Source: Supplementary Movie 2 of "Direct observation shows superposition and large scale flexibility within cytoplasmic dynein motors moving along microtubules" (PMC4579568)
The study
The authors use cryo-electron microscopy to examine the structures of artificially dimerised Dictyostelium discoideum cytoplasmic dynein on microtubules in the presence of ATP, with fluorescence assays to characterise the constructs.

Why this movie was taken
It is a cell-free, single-molecule test of the construct used for cryo-EM, GST-380H7. In this dimer the dynein tail is replaced by GST, and the microtubule-binding tip (stalkhead) by that of human axonemal dynein 7. Pink spots: dynein labelled with the dye DY-647 through a SNAP-tag (about 0.5 dye per motor domain). Cyan: porcine-tubulin microtubules, partly Oregon Green 488-labelled, polymerised with GMPCPP and held on the glass by antibody. Buffer contains 1 mM ATP; methods give 25 °C. Total internal reflection fluorescence (TIRF) imaging, one field, 150 ms per frame, 160 frames (about 24 s); field 27.2 µm wide and high (170 pixels, 0.16 µm per pixel). No clock, scale bar or microtubule polarity marks are visible in the frames seen.

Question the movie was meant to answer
How do individual GST-380H7 dimers behave on and around microtubules in ATP?

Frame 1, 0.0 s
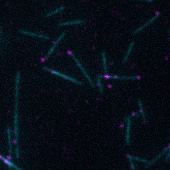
Each GST-380H7 dimer joins two dynein motor domains through GST. In each one, an AAA+ ring hydrolyses ATP, a linker bends and straightens to produce force, and a stalk carries the small microtubule-binding tip. From other work, ATP binding loosens a dynein head's grip, and the head rebinds before its power stroke. A dimer walks toward the minus end only if one head tends to hold on while the other steps. Here the tip comes from human axonemal dynein 7, so the movie tests whether two such heads can sustain a run, or whether they bind briefly, diffuse along the lattice or let go. GMPCPP keeps the microtubules from shortening, so any travel along them would belong to the motors.

At the start, with ATP present, some dynein is already bound: discrete DY-647 spots lie along several microtubules and at or beside a few ends, while many stretches are bare. End spots could be motors that have walked to minus ends, but without polarity marks or motion that is a guess. The brightest spot, near where two microtubules meet, probably holds several dimers. Spots away from any filament are probably motors stuck to the glass. At about 0.5 dye per motor domain, roughly a quarter of dimers would be invisible if labelling is random, so bare lattice need not be empty.

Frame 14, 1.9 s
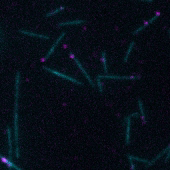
Most dimers are exchanging rapidly with solution: DY-647 spots appear on previously bare microtubules and many vanish within a few tenths of a second. The pair on the long left-hand filament seen at 0.9 s was gone by 1.4 s, a turnover that fits weak-binding ATP states letting both heads release, although dye blinking could mimic some losses.

A few motors instead advance steadily. The one at the central diagonal microtubule's end moves inward about 0.8 µm at roughly 0.4 µm/s, and another, on a short right-hand filament, goes about 1.1 µm toward its lower end at nearly 0.6 µm/s, neither visibly reversing. Motors stuck beside the filaments stay put, so the field is not drifting; the microtubule signal looks like one repeated still image and cannot itself report track movement. Slow stepping explains such one-way travel well, but two tracks cannot exclude diffusion. The bright group on the horizontal filament splits and shifts about 0.5 µm or more away from the corner, then disappears between 1.7 and 1.9 s, so its motors probably detached. Two other end spots barely moved.

Two off-filament spots that I called stuck disappeared within about 1.4 s, so their adhesion was brief or their dye bleached.

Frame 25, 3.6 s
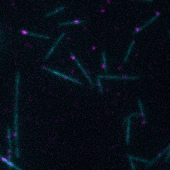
One dimer completes a run that fits processive stepping, while others slide, exchange or hold. On the short right-hand filament the motor keeps its direction and even pace, coming close to the lower end by 2.7 s after about 1.5 µm at 0.6 µm/s; free diffusion would rarely stay so straight. The central diagonal motor advances about 0.3 µm more by 2.5 s, then pauses; its signal goes dark at 3.3 s and returns at the same place within two frames, probably a dye blink, although rebinding is possible. A pause does not undo its earlier one-way travel.

Fast movement appears on the short, near-vertical microtubule. DY-647 signal is smeared over nearly 2 µm within one exposure at 2.6 s, compact at 2.7 s, double at 3.0 s and nearer the upper end at 3.3 s. The smear suggests a loosely held dimer diffusing along the lattice, or several dimers. Signal about 1 µm lower at 3.6 s looks like a reversal, but the upper spot faded first and two spots were present at 3.0 s, so a fresh landing is at least as likely.

Other dimers land on filaments that were bare, including one at an end, while the upper-right end motor stays put. These holds could reflect tighter binding, sticking to the glass, or waiting at the end of the track.

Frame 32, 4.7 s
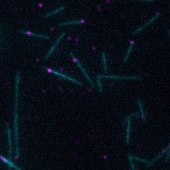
Several dimers now make one-way excursions that fit processive stepping, alongside motors that slide or let go. On the upper near-horizontal microtubule a dimer (or small cluster) advances about 1 µm without visible reversal and is close to the filament end by 4.7 s, roughly 0.9 µm/s. On the upper-left microtubule another goes about 0.7 µm inward from its end. The central diagonal motor, which had paused, resumes in its original direction by about 0.4 µm. On the short right-hand filament a new dimer binds and moves about 0.4 µm toward the lower end, the same way as the run before it. Two motors sharing a direction on one lattice is what stepping toward a minus end predicts, and diffusion does not. Probably one head stays attached while the other releases with ATP and rebinds, though polarity is unmarked.

Others behave differently. Below the central diagonal, one dimer binds an end at 3.8 s, slips inward and is lost by 4.3 s. Another then appears at the opposite end, and signal lies about 0.8 µm inward one frame later, which suits weakly held sliding or a second landing. The near-vertical microtubule's motor drifts about 0.5 µm toward the upper end and disappears by 4.3 s, probably released.

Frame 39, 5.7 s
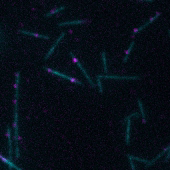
Binding and release are frequent, but the longer-held dimers keep stepping or pause where they are. On the microtubule just below the central diagonal, the end motor's signal fades by 5.1 s as another appears about 4 µm away. Stepping could hardly cover that distance in 0.15 s, so one dimer probably left while another landed. By 5.7 s both sites are occupied again, suggesting repeated capture at favoured sites, perhaps lattice defects or glass contacts. Contacts on the horizontal filament last under about half a second, while several dimers land along the long left-hand one.

The motor that ran along the upper near-horizontal microtubule stays near its end until 5.4 s and is gone by 5.6 s, as expected if a stepping dimer runs out of track, then releases. On the short right-hand filament a weak signal moves about 0.6 µm farther toward the lower end at roughly 0.5 µm/s without reversing and is nearly there by 5.7 s. It follows the same direction as the run at 0–2.7 s, so stepping explains it better than sliding.

The central diagonal motor does not move all second; after about 1.5 µm of one-way travel this reads as a pause rather than evidence against stepping. Two other motors vanish and signals reappear 1–2 µm away; blinking with sliding, or replacement, fits equally well.

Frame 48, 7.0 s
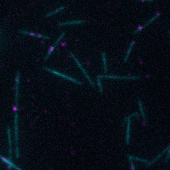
Release now outpaces holding on several filaments, while the dimers that stay bound advance in the directions already seen on their tracks. By 6.0 s the long-held central diagonal dimer, both motors on the filament below it and most of those on the long left-hand one are gone, probably detached, though bleaching or blinking could remove some. Later landings are short: a dimer bound at the central diagonal's end and another on the horizontal filament, both seen at 6.6 s, are gone by 6.9 s.

The remaining motor on the long left-hand filament goes about 1.2 µm toward the lower end, but unevenly: it nearly pauses from 6.0 to 6.6 s, then covers about 0.7 µm by 6.9 s. That fits bursts of stepping, or weakly held sliding between tighter grips. On the upper-left filament, a motor creeps about 0.4 µm inward, the same way as the one before it. On the short right-hand filament the motor reaches the lower end by about 6.3–6.8 s and stays there, as a stepping dimer would if it held on at a minus end. The upper-right microtubule's bright motor holds its inner end until 6.8 s, then signal lies 0.8 µm along by 6.9 s, by sliding or exchange.

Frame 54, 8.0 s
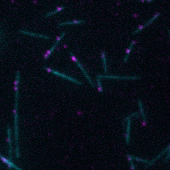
Landing now outpaces release, so the earlier thinning was a fluctuation in exchange with solution, not a lasting loss of motors to bleaching. Dimers land near ends of the central diagonal filament and the one just below it, and two settle about 0.9 µm apart on the long left-hand one. Both motors on the upper-left filament are gone by 7.4 s.

Two kinds of movement contrast. On the topmost short microtubule, signal goes from mid-filament back to one end by 7.7 s, then covers about 2.4 µm the other way in 0.3 s. That is far too fast for dynein stepping, so weakly held heads are probably diffusing, unless different dimers are landing; two separate spots at 7.5 s make that likely. The bright motor on the long left-hand filament instead creeps about 0.45 µm in a second toward the lower end, as before. The motors parked at the ends of the upper-right and short right-hand filaments stay put meanwhile, so this is stepping-like movement and not field drift. On the steep filament left of the central diagonal, a dimer creeps slightly until 7.7 s, then shifts about 0.6 µm toward the lower end in one frame and stops, suggesting brief weakening of its grip between tight holds.

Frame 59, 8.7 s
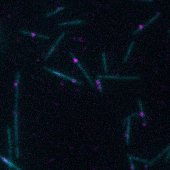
Release again outpaces landing on several filaments, and the dimers show every grade of grip at once. The steep filament left of the central diagonal loses its three visible motors within 0.3 s, and a later dimer is seen there in one frame only. On the filament below the central diagonal, the end dimer disappears as another signal appears about 2.9 µm away within one frame, far too fast for stepping, so this is either replacement or fast sliding.

On the upper-left filament a newly seen dimer shifts about 0.8 µm inward in one frame, then holds, again suggesting loose contact followed by a tighter grip. The bright central diagonal motor instead advances about 0.4 µm in 0.7 s without visible reversal, which suits slow stepping. Its elongated signal also becomes compact, so if it held two dimers, loss of the rear one would exaggerate the advance. The long left-hand filament's creeping motor barely moves now, giving little further support for sustained stepping there.

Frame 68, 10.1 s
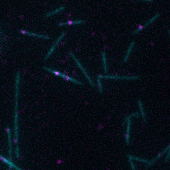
Many longer-held dimers let go in this interval and others take their places, though some walk before they leave. On the short filament under the horizontal one, two motors move upward side by side, each about 0.3 µm between 8.7 and 9.3 s and keeping roughly the same spacing, at about 0.4 µm/s. Parallel advance in one direction suits two dimers stepping on one lattice. At 9.3 s the rear signal is lost as the front one becomes brighter; all are gone by 9.6 s. A last quick slide together before release, or a separate loss and landing, is possible.

The central diagonal motor dims without moving by 9.0 s and is gone by 9.3 s, which suggests that it held more than one labelled motor or dye. On the long left-hand filament the upper motor is lost after 9.0 s, while the creeping one dims but stays faintly at its site, so it has paused and probably lost a partner or a dye.

Below the central diagonal, signal shifts about 0.9 µm to the end within a frame. It holds near there until 9.9 s, then is lost as signal appears 1.7 µm inward one frame later, so sliding or replacement fits better than stepping.

The upper-right motor stays in place throughout, while new dimers land on the upper-left and upper near-horizontal filaments and begin to advance.

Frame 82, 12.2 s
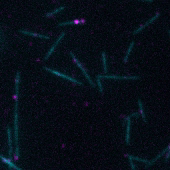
Sustained processive runs now stand out against the exchange. A dimer on the upper-left microtubule travels about 2 µm inward from near one end in 2.1 s, roughly 0.9 µm/s. The bright motor or cluster on the upper near-horizontal one covers about 1 µm at 0.5 µm/s, approaching the filament's end. A third motor creeps about 0.8 µm toward the lower end along the long left-hand filament between 10.8 and 12.2 s. All advance gradually without visible reversal, and each goes the same way as earlier motors on its own filament, so free diffusion is unlikely. The microtubule image is a repeated still, but these three tracks head in different directions in the field, which rules out drift. One head probably stays bound while the other takes its ATP-driven step; the approached ends are then probably minus ends.

Below the central diagonal, two dimers held in turn each creep about 0.4–0.5 µm toward the upper-left end, at 0.3–0.5 µm/s, before the signals there mostly vanish. Other contacts are brief. The long-held upper-right motor goes between 11.1 and 11.4 s, by release or bleaching; the brighter spot then about 3.6 µm away is probably another dimer.

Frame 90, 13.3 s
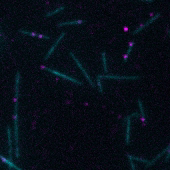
Stepping continues on some tracks and ends on others. The bright cluster on the upper near-horizontal microtubule keeps creeping, about 0.2 µm by 12.8 s, loses more than half its signal, then the remainder goes another 0.3 µm the same way by 13.3 s. The advance carries on at a similar or slightly higher pace, so the cluster was not stalled, and the dimming probably marks loss of dimers or dye from an unresolved group. The bright motor on the long left-hand filament creeps about 0.3–0.4 µm, with its signal elongated at 12.6 s, so exchange of partners could mimic part of that. On the steep filament left of the central diagonal, a dimer moves about 0.7 µm toward the lower end between 12.3 and 13.0 s.

The upper-left run ends at about 12.3 s as its signal fades; later signals there jump between sites about 1 µm apart, and two dimers are visible at 13.3 s.

On the short right-hand filament, signal goes about 2 µm away from the lower end by 13.1 s, in uneven jumps and against the earlier runs there. That is best read as diffusion by a weakly held dimer, although successive landings could mimic it.

One dimer holds the lower end of the steep filament until 13.2 s; as it disappears, another appears at the neighbouring filament's end. A very bright off-filament cluster, motionless from 12.5 s, is probably stuck to glass.

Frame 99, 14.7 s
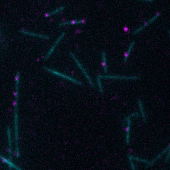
Dimers on several filaments keep moving in the direction already seen on each, while others exchange. On the long left-hand microtubule the upper motor goes about 0.6 µm toward the lower end between 13.3 and 14.1 s, then nearly stops. The lower motor is lost by about 13.7 s, and a new dimer binds behind the remaining one by 14.1 s and advances about 0.4 µm the same way by 14.6 s. Two motors moving alike on one lattice again suits stepping better than loose sliding. On the steep filament beneath the upper-right one, a dimer moves about 0.5 µm toward the upper end between 13.1 and 14.0 s. On the upper-right microtubule, a dim motor goes about 0.6 µm toward the outer end.

The motor that had walked along the upper near-horizontal microtubule is gone by 13.5 s, probably released before reaching the end. A dimer then binds behind that point, holds from 13.8 to 14.4 s, and a brighter signal lies 0.65 µm farther on at 14.7 s, by sliding or exchange.

The upper-left dimer holds still for about a second before being lost. The off-filament cluster dims at 14.2 s and recovers in place, so dimming alone need not mean detachment.

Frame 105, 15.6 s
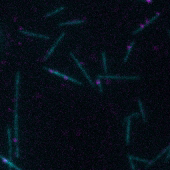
Release dominates most of this interval, and no dimer makes a clear stepping run. Both motors on the upper near-horizontal microtubule are gone one frame after the 14.7 s jump, so that shift gains no support as stepping. The long left-hand filament loses all three dimers by 15.0 s, while one landing near its lower end at 14.8 s then barely moves, suggesting a tighter grip.

On the topmost short microtubule, a dimer shifts about 1 µm inward in one frame, slips back about 0.6 µm, holds and is lost by 15.3 s: reversal that suits diffusion by weakly bound heads. The motor on the steep filament beneath the upper-right one holds until 15.3 s, then signal lies about 1.2 µm along by 15.6 s. That is too fast for the slow stepping suggested earlier, and two spots at 15.4 s make exchange possible.

Landings resume by 15.6 s, notably on the upper-right filament and below the central diagonal. The off-filament cluster disappears at 15.4 s, either freed from the glass or temporarily dark.

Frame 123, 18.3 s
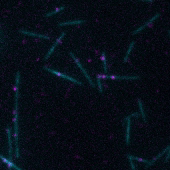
Processive stepping returns on three tracks while many dimers simply bind, hold or let go. A bright dimer on the upper-left microtubule is about 3 µm inward from the dimer seen at one end at 15.6 s, too far to call it the same motor. From 16.1 to 17.9 s it advances about 0.8 µm at 0.45 µm/s, always the same way, then is lost by 18.3 s, short of the end. On the upper-right filament a dimer goes about 0.9 µm toward the outer end at nearly 1 µm/s before both it and the motor parked at that end are lost at about 16.6 s. On the long left-hand filament the landed motor moves about 1 µm toward the lower end by 16.4 s, gaining pace, then is lost. From other work on a like-designed chimera, forward steps of about 8 nm are mixed with backward ones, and the heads' steps appear uncoordinated (PMC6978368), so the upper-left run is a net gain of roughly 100 steps.

Holding is equally clear elsewhere. A dimer stays at the upper end of the short filament above the horizontal one until 17.6 s, and another below the central diagonal holds until after 17 s, at a site occupied earlier, which suggests a favoured site or glass contact. The topmost filament is reoccupied and its motor creeps about 0.3 µm. By 18.3 s three dimers have landed on the previously bare horizontal filament, so capture remains active.

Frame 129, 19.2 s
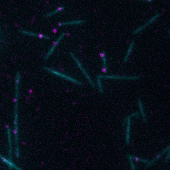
Short advances toward filament ends now appear within rapid exchange. On the short filament above the horizontal one, a dimer moves about 0.4 µm toward the upper end by 18.8 s without visible reversal, then holds there. That fits stepping to the end of the track, though so short a path cannot exclude diffusion. The topmost filament's motor holds until 18.9 s, then shifts roughly 0.4 µm, so that site was not a permanent glass contact.

The horizontal filament loses two of its three motors within one frame and the last by 18.9 s, so those landings were weakly held. On the steep filament left of the central diagonal, signal seen near the lower end at 19.1 s lies about 1.8 µm away one frame later, by fast sliding or replacement.

Dye blinking complicates release: a motionless off-filament spot and the motor below the central diagonal each go dark for one frame, then return in place, although rebinding is possible for the latter.

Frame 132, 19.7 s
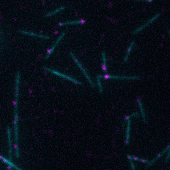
Capture and release dominate this half-second, with one candidate stepping run among much faster movements. On the long left-hand microtubule, the middle dimer advances about 0.4 µm toward the lower end without visible reversal, the same direction as earlier motors there. At about 1 µm/s this fits processive stepping, though the path is short. Lower on the same lattice, signal lies 2.3 µm farther along within 0.3 s and then nearly stops, so a weakly held dimer slid or another replaced it. Signal on the steep filament also reappears, then shifts 0.4 µm in one frame, too fast for stepping.

On the upper near-horizontal filament, one dimer keeps its end while a brighter signal appears at the other by 19.5 s and holds. Both ends cannot be minus ends, so end occupancy alone does not show arrival by walking.

The upper-left motor is lost by 19.7 s, as is the one at the upper end of the short filament above the horizontal one, probably by release. The topmost motor goes dark, returns in place and disappears again, by blinking or rebinding.

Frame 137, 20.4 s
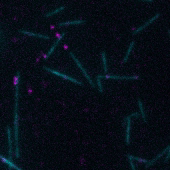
Release outweighs retention this interval, and no dimer makes a clear stepping run. The middle and lower motors on the long left-hand filament are gone by 19.8 s, so the earlier candidate run there gains no further support. At 20.4 s a bright signal, elongated along the lattice, appears near that filament's upper end, probably two dimers landing together or one sliding during the exposure.

On the horizontal filament, one motor holds its site and then dims in place by 20.3 s, as loss of one member of a cluster or of one dye would cause. Meanwhile signal shifts about 1.7 µm toward the far end in one frame, too fast for stepping, so a weakly held dimer slid or another landed.

The bright end motor on the upper near-horizontal filament stays put until 20.1 s, dims and is lost by 20.4 s, probably by release. Three bright spots lie off the lattice near the steep filament left of the central diagonal, two of them new, so some dimers are probably sticking to glass.

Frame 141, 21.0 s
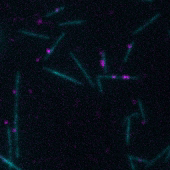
Dynein dimers switch between loose, fast movement and firm holding, and the horizontal filament is quickly refilled. On the steep filament left of the central diagonal, signal shifts about 1.2 µm inward from the lower end in one frame, then stays nearly still from 20.6 to 21.0 s. On the upper near-horizontal one, a dimer at the end is about 0.9 µm inward a frame later, then lost. Both jumps are far too fast for stepping, so weakly held heads probably slid, or other dimers landed.

On the short filament above the horizontal one, signal moves about 1 µm toward the upper end in 0.45 s without reversal, but in jumps separated by a pause; arrivals could mimic this. The horizontal filament empties by 20.6 s, then bright signals appear at two sites at 21.0 s, by fresh capture.

The off-filament spots I called probably stuck shifted or vanished within 0.3 s, so those near the steep filament were at most briefly held.

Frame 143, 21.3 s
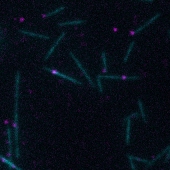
Weakly held sliding and rapid exchange dominate these two frames, and no dimer makes a steady run. On the short filament above the horizontal one, the brighter DY-647 signal stretches along the lattice at 21.2 s, then is compact and dimmer at the lower end by 21.3 s. That is about 1.2 µm in 0.3 s, opposite to the upward movement I described at 21.0 s, so diffusion now explains this track better than stepping, although some dimers also appear to have left.

The dimers on the two steep filaments are lost within one frame, probably by release. On the horizontal filament, one site empties while the other keeps a compact, dimmer signal. The topmost motor holds until 21.2 s, then signal lies at the filament's end 2.3 µm away, by fast sliding or replacement.

New dimers bind below the central diagonal and at the upper-right filament's lower end by 21.3 s, so capture continues as others leave.

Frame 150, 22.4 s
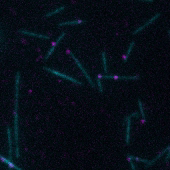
Most dimers release and fresh ones land, while the horizontal microtubule shows exchange followed by firm holding. Its earlier signal is gone by 21.5 s, when two spots lie about 1.2 and 2.5 µm nearer the corner. At 21.6 s only the spot nearer the corner is visible; at 21.8 s both are, and from 21.9 s the farther one alone remains. This is best read as two dimers, one blinking or briefly detaching and the other leaving, rather than one motor sliding back and forth. The remaining motor stays at its site to 22.4 s, dimming at 22.2 s and recovering in place, by blinking or rebinding.

The bright motor below the central diagonal and the one above the horizontal filament are gone within one frame. The upper-right end motor holds until 21.6 s, then is lost by 21.9 s. On the upper near-horizontal filament, signal creeps perhaps 0.3 µm toward the end, too little to establish stepping on its own.

By 22.4 s dimers occupy both steep filaments, the horizontal filament's corner end and the central diagonal's upper end, so capture remains active.

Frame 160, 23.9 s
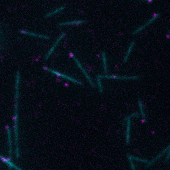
Dynein dimers end the movie as they began, mixing one-way advance, firm holding, fast sliding and brief capture. On the long left-hand microtubule, signal advances about 0.8 µm toward the lower end between 22.4 and 23.1 s without reversing, then holds to 23.9 s. At about 1 µm/s this fits a short processive run in the direction all earlier runs took there, but the spot brightens on the way, so a second dimer landing could mimic part of it.

On the steep filament left of the central diagonal, a dimer shifts about 1.6 µm downward within 0.3 s, holds, then is gone by 23.1 s. That is too fast for stepping and suggests sliding or replacement. The horizontal filament's middle site empties at 23.1 s and is reoccupied nearby by 23.4 s, supporting a favoured capture site. One motor near the lower end of a short right-hand filament stays put throughout, tightly bound or stuck.

Across the whole movie, most contacts are brief, but dimers that hold long enough to follow usually advance, and almost all on one filament go the same way. That is what ATP-driven stepping toward the minus end would produce, interrupted by pauses, slides and release. From other work this tip raises microtubule affinity (PMC6978368), so a generally weak grip is not an obvious cause of the interruptions.

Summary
GST-380H7 dimers land from solution, grip the lattice through two axonemal dynein 7 tips, and walk, pause, slide or release. ATP binding probably loosens each head's grip, so a run lasts only while the other head holds. Most contacts are brief, and landing continues throughout (about 1.6 detected per filament per second) with no progressive loss to bleaching.

Dimers that stay longer mostly go one way. Of 93 tracks with at least four detections, 56 moved more than 0.2 µm, and 54 of those went in the shared direction of their own filament; about 38 would match by chance. Clear runs include a short right-hand filament (0–2.7 s and 3.6–6.3 s), the central diagonal (0–5 s), the upper near-horizontal (3.3–4.8 s and 9.6–13.4 s), the upper-left (9.9–12.3 s and 15.8–18.0 s) and the long left-hand one (10.5–14.1 s). Directions differ between filaments and glass-stuck spots stay put, so field drift cannot explain them; the microtubule image is a repeated still and cannot report track movement. Faster jumps and smears suggest that some dimers also slide, although many jumps could be one dimer leaving as another lands.

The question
The movie answers much of it. Individual dimers bind reversibly in ATP, and those that hold usually step processively for about 0.3–2.5 µm with pauses. Moving tracks have a median speed near 0.5 µm/s, about 0.3 µm/s when pausing tracks are included. That exceeds the mean of 0.19 µm/s reported for the chimera, against 0.61 µm/s with the native tip, a slowing attributed to tighter microtubule binding (PMC6978368); few tracks and selection of visible movers may explain the gap. In the companion movie GST-380H7 also decorates microtubules more densely and moves more slowly than GST-380, which fits tighter binding.

It cannot prove that the shared direction is minus-end directed, because polarity is unmarked. Diffusion is probable but less secure: signal smears at 2.6 and 21.2 s and goes against the run direction on the short right-hand filament at 11.9–13.1 s. Exchange and blinking blur identity, and no ATP-free or ADP comparison is shown.

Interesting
Motors may wait at the ends they walk toward. On the short right-hand filament signal reaches the lower end at 6.3–6.8 s and stays until 9.0 s, and the upper-right filament's outer end, toward which its motors move, is often occupied until 9.2 s and again at 13.8–16.6 s. Low-to-moderate confidence, since glass contacts could also hold motors; use polarity-marked microtubules and compare dwell at the two ends.

One interior site may capture dimers. A spot returns to the same place on the filament below the central diagonal at least six times, including 2.6–4.5 and 15.3–17.6 s, and moves little. Low-to-moderate confidence, because a blinking motor stuck beside the lattice would look alike; map landings for minutes and vary the surface coating.

Dimers may switch between stepping and sliding. After a signal was lost, another appeared 0.45–2 µm away on the same filament in the next frame about 17% of the time, against 10% expected from random landing, so most such jumps could be exchange and a minority real slides. Low confidence; use sparser labelling and faster frames, and compare ATP, ADP-vanadate and no nucleotide.

